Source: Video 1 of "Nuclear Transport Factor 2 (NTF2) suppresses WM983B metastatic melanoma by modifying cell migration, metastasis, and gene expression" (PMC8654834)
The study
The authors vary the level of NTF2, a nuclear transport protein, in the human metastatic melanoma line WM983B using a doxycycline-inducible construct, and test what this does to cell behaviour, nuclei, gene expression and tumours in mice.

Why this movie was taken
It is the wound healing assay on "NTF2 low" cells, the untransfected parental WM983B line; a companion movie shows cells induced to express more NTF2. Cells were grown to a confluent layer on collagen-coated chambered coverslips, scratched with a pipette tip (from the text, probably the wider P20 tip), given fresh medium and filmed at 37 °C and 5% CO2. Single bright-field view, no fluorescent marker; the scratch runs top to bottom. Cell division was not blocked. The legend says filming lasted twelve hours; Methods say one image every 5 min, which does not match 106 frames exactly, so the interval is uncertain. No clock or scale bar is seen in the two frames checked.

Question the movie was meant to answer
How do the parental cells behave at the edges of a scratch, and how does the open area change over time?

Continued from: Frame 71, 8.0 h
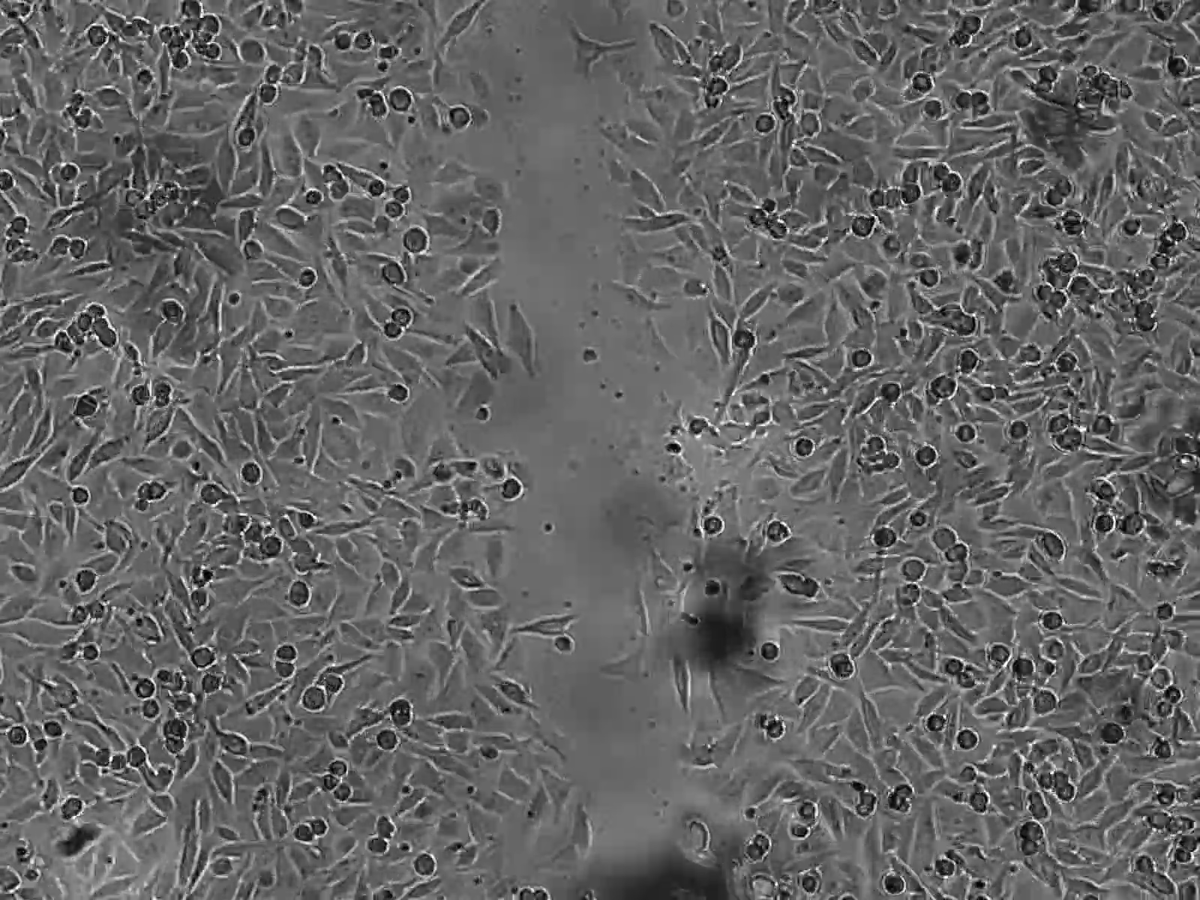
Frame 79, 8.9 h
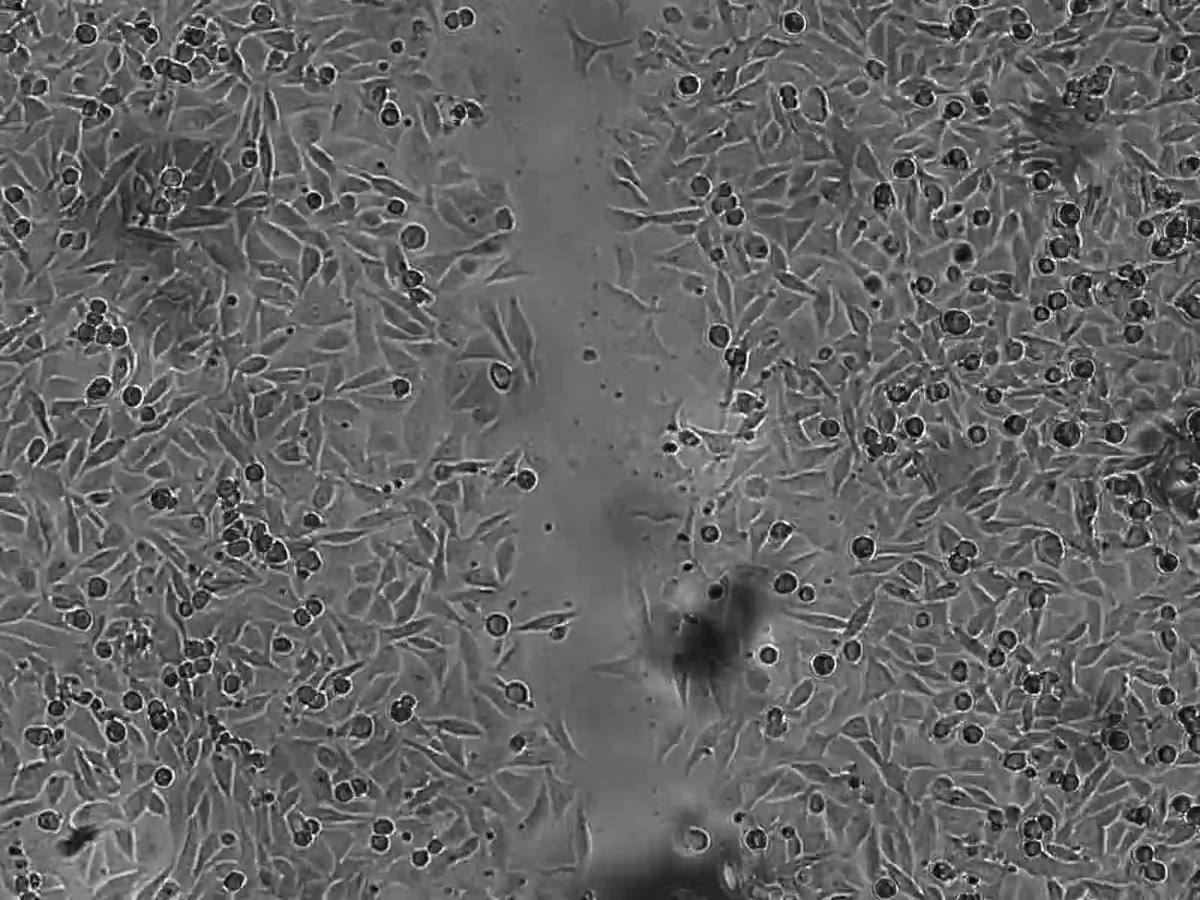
Border cells are now making modest gains on the free collagen, most clearly in the upper half. On the upper left margin an oval cell shifts slightly into the lane, while opposite it a spindle pushes its tip farther out, so the gap there is a little narrower than at 8.0 h. Actin protrusion is probably beginning to outlast contraction, but the branched cell at the top holds its place, and no continuous front advances.

Other cells leave the spread state. Above mid-height on the left margin, a bright-rimmed oval body appears late beside two spindles. Lower down, a flat cell just behind the free spindle draws up into a bright-rimmed sphere by 8.8 h, and at 8.9 h the lower left spindle I have been following does the same, keeping a short tail. Mitotic rounding or lost adhesion could explain all three.

Behind the lower right margin, an elongated, dark-cored body resolves early into two round cells that move slightly apart and persist. This fits division, although two overlapping loose cells could separate similarly. Proliferation may therefore be adding cells, but it has not visibly closed the lane by itself.

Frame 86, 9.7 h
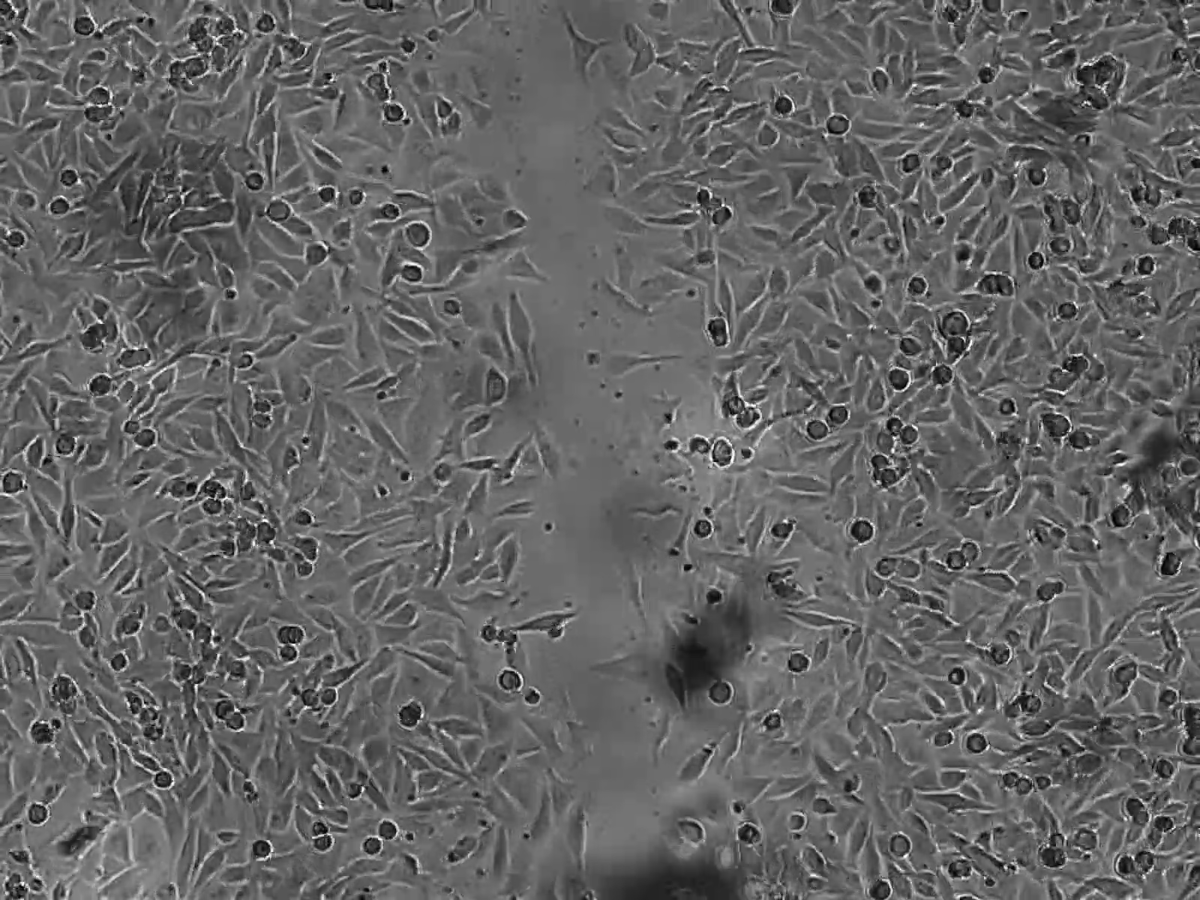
The border cells keep turning over between grip and release, with small net gains that are clearest in the upper wound, where the gap is slightly narrower than at 8.9 h. Just above mid-height on the right margin, a thin spindle becomes distinct around 9.4 to 9.5 h, its tip pointing across the lane. An angular cell on the upper left also reaches further in. Both fit actin protrusion holding on collagen, still without a continuous front.

On the left margin behind the free spindle, the cell that had rounded by 8.8 h elongates at 9.1 h and becomes two bodies at 9.3 h. Rounding, elongation and splitting within about half an hour make this the clearest probable division so far; adherent cells generally loosen their grip and round up on entering mitosis (PMC7423972). The lower left cell that rounded at 8.9 h stays round beside it. Higher up, the bright-rimmed oval cell beside the two spindles flattens into a leaf shape without clear daughters, so for that cell temporary loss of adhesion now looks likelier than mitosis.

On the lower right margin, a smooth round cell becomes irregular, then granular and fragmented, probably dying. A round neighbour shifts toward the lane without spreading, more like drift than crawling.

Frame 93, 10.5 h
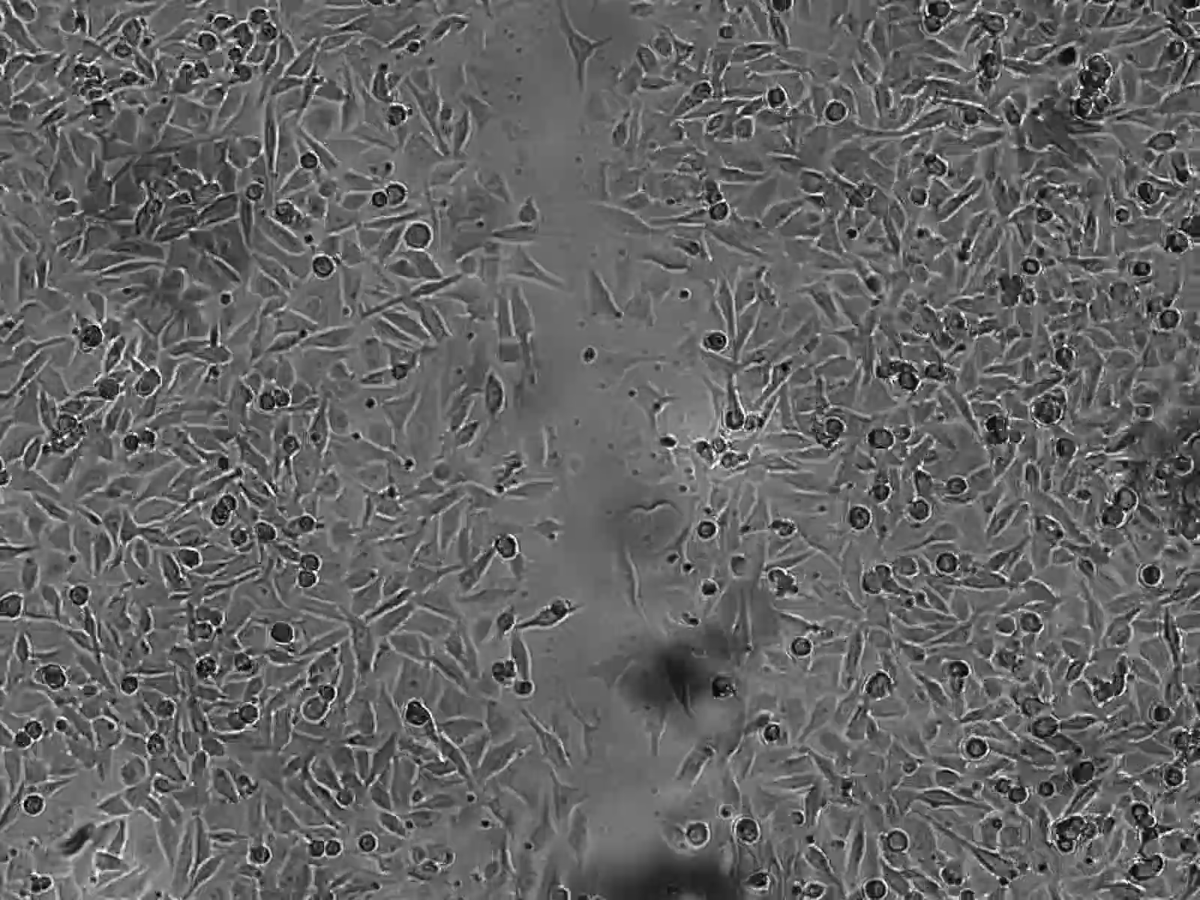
Cells at the wound edge are now closing part of the upper gap one by one. Above mid-height, a flat left-margin cell stretches its tip into the lane, and on the right a slender cell broadens into a stable triangle. They now face each other across a much narrower strip, which fits actin protrusion holding on collagen. The thin spindle that pointed across the lane at 9.7 h is lost, with a small branched cell nearby, so grip still fails. Lower down, a right-edge cell shows a wider, curved front, probably a lamella, but the lane stays open.

The lower left cell that rounded at 8.9 h turns lumpy at 10.2 h and is lobed by 10.5 h. About 1.3 h of rounding before this change fits division, although blebbing is possible. Other cells leave the spread state: just below mid-height on the left margin, an elongated cell rounds up by 9.9 h and stays put, and another does so behind the right margin by 10.1 h. Both fit mitotic entry, though detachment is possible.

Beside the lower right lane, a smooth round cell turns lumpy, then granular, probably dying. Higher on that edge, a bright-rimmed round cell gives way to smaller bodies, so division or fragmentation remains unresolved.

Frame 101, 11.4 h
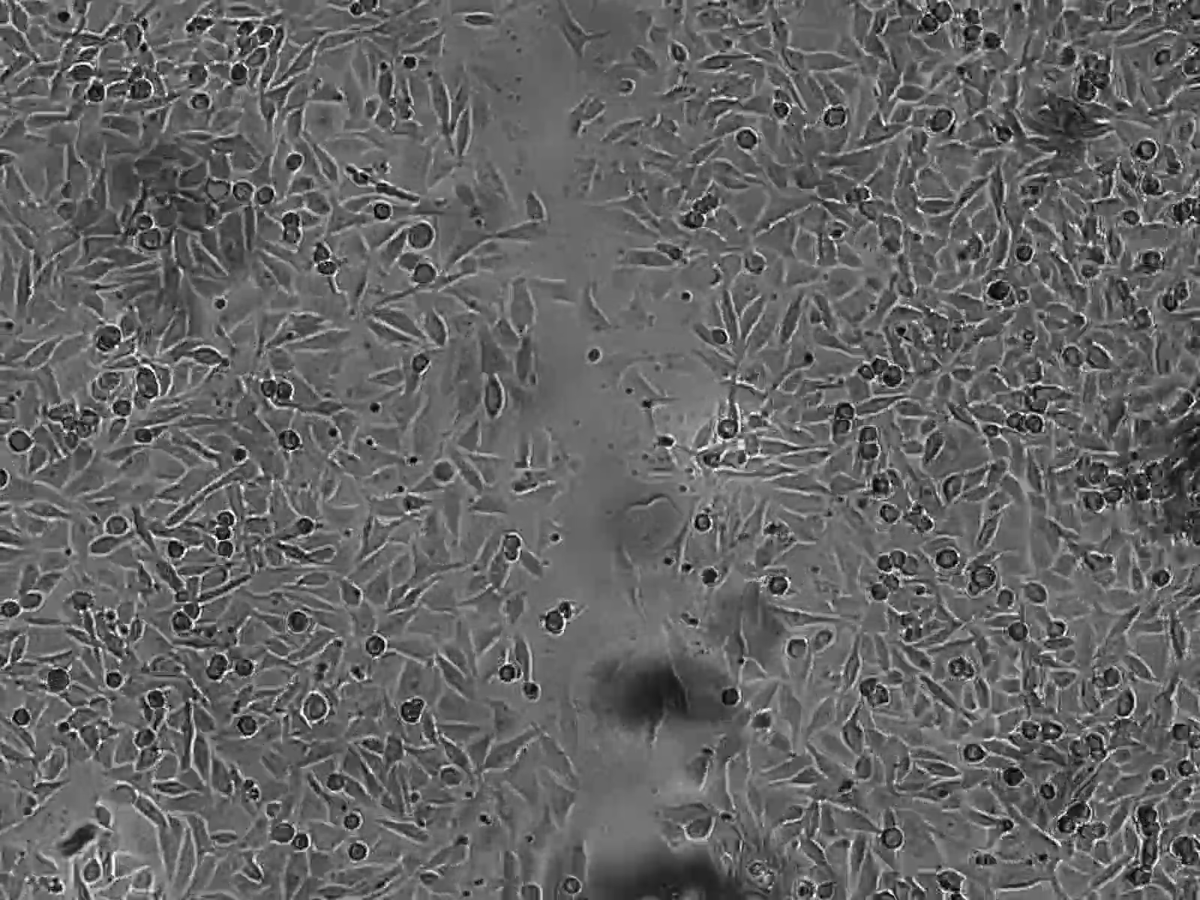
The border cells end this stretch with grip still provisional, and the gap is only slightly narrower near the top and otherwise about as wide as at 10.5 h. Above mid-height, the left-margin cell keeps its tip in place across the lane while its body shifts forward and fades, probably flattening, and the triangular cell opposite becomes narrower. At the top, the branched cell loses its long arm, while cells on both upper margins reach slightly further in. Protrusion and actomyosin contraction probably remain nearly balanced.

The free spindle in the lower lane rounds up by about 10.7 h and then stays round. It looks two-lobed because its old round neighbour touches it, so division is not shown. The left-margin cell that rounded at 9.9 h changes at 10.6 to 10.7 h into two irregular bodies that stay close together. About 0.7 h of rounding before the split fits division, though blebbing or contact between two cells is possible.

Beside the lower right lane, the granular cell condenses into a small, dark body, supporting death. Just above it, another lumpy cell becomes smooth and round, so lumpiness alone does not prove death.

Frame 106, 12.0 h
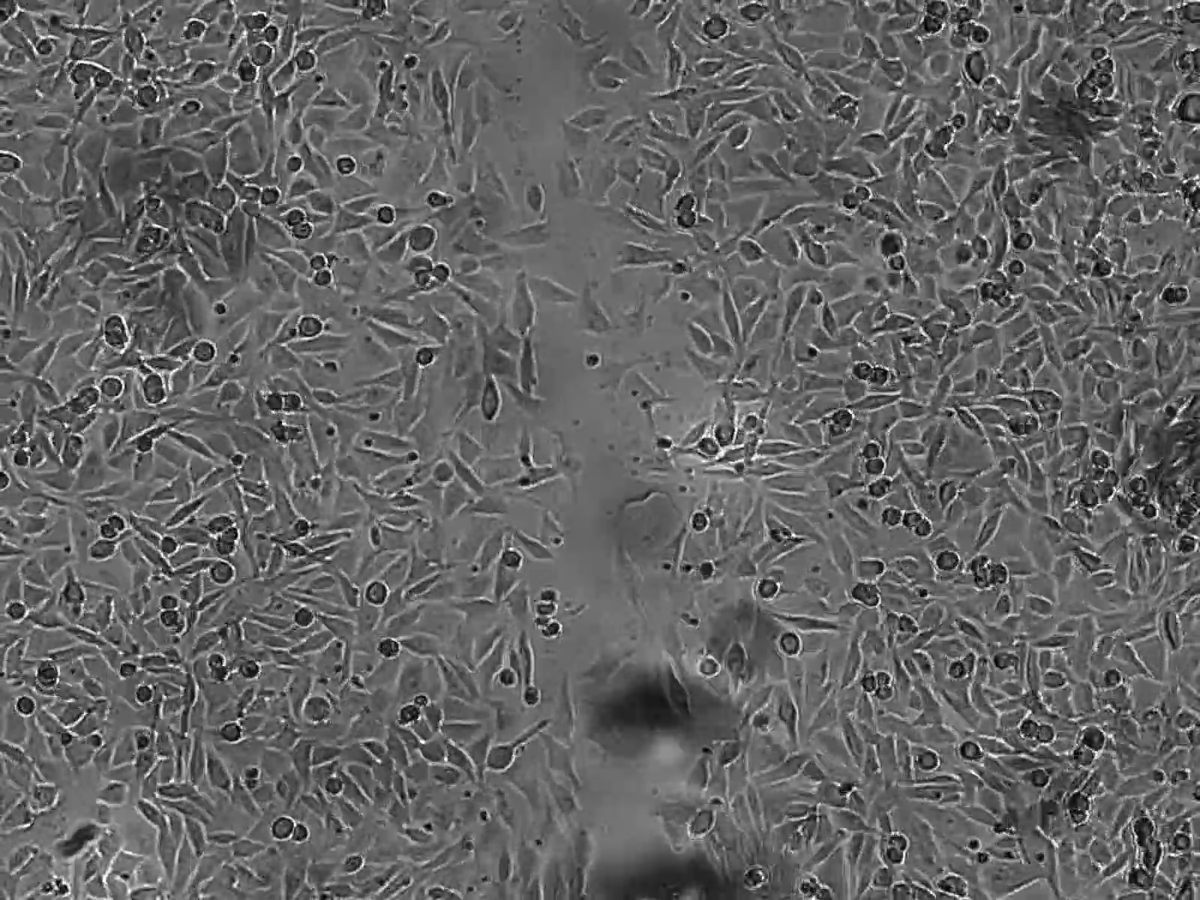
After twelve hours of individual crawling the border cells have narrowed the lane to a little under half its starting width, most just above mid-height, but the wound stays open and has changed only slightly since 11.4 h. Above mid-height, the left-margin cell extends its tip a little farther while the triangular cell opposite shrinks and fades, so probably grip gained on one side is still lost on the other. The broad curved front on the right edge holds without advancing. On the lower left margin, a cell swells into a rounded body with a thin process aimed at the lane, perhaps a retracting spindle.

The rounded free spindle becomes two bodies at 11.7 h, about an hour after it rounded, and these form a row of three with the old neighbour. That timing favours division, though fragmentation is possible. The left-margin cell that rounded at 9.9 h leaves one round body beside a flatter cell, which neither proves nor excludes division.

Beside the lower right lane, a round cell drifts a short way into it after 11.7 h without spreading. A leaf-shaped cell appears alongside, probably flattening.

For these low-NTF2 cells, the movie shows active turnover of shape and grip, with single protrusions often lost while the margins advance steadily.

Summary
WM983B cells close this wound as individuals: each regains grip on collagen, elongates and crawls, probably by actin protrusion and actomyosin contraction. At 0.0 h many cells are rounded and the margins compact. By 2.1 h more border cells are spread, and the gap is only about a tenth narrower. By 4.8 h spindles and flat cells line both edges and the gap is roughly a fifth narrower. By 8.0 h it is about two thirds of its starting width overall and roughly half just above mid-height. By 12.0 h it is a little under half overall: about a third just above mid-height, about half near the top and bottom.

Single extensions were often lost, yet the margins advanced slowly and steadily, slightly faster after about 6 h. Several cells at or in the lane rounded up and split into two after roughly 0.5 to 1.3 h, which fits division, while others became granular and fragmented, suggesting death. The contribution of proliferation to closure, and that of NTF2, remain unmeasured.

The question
The movie answers this largely. Parental cells re-spread, elongate and enter the gap singly or in loose groups, without a continuous sheet, and the open lane shrinks from about 18% to about 8% of the field width without closing. The 2.1 h frame shows the slow start. The exact fraction depends on how the ragged edge is drawn, from under half to about 60% of the original width; part of the right margin is hidden by an out-of-focus object, and there is no scale bar. In the companion movie of cells induced to express more NTF2, the wound narrows by no more than about 6%. That contrast agrees with faster closure at low NTF2, but the companion scratch is nearly twice as wide and its layer differs, and each is one field, so replicates are needed. Because division was not blocked, migration and proliferation cannot be separated.

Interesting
1. Round, refractile cells fall steadily, even far from the wound, to between about a fifth and two fifths of their starting number by 12.0 h, depending on how strictly they are counted, while spindle cells become common. Recovery from scratching or medium change, or loss of loose cells, could explain this. I am confident in the trend, not its cause. Unscratched wells with the same medium change, a viability dye and cell tracking would test it.

2. One round cell separates from a two-lobed body on the left edge at about 1.9 h, moves a little into the lane, spreads by 4.8 h, is a spindle until about 10.5 h, rounds up by 10.7 h and splits at 11.7 h. A cell may thus settle, grip and divide within the wound. Two divisions in ten hours would be fast for one cell, so the first separation may have been only loss of contact; fragmentation at the end remains possible. My confidence is moderate. A histone reporter plus a caspase sensor would decide.

3. A broad, curved front develops on the right margin near mid-height: a faint line early, distinct by 8.9 h, wide by 10.5 h, then nearly stationary, among mostly spindle neighbours. Two migration modes may coexist. My confidence is moderate for the shape, low for the mechanism. Live actin imaging with Rac or ROCK inhibition would test this.

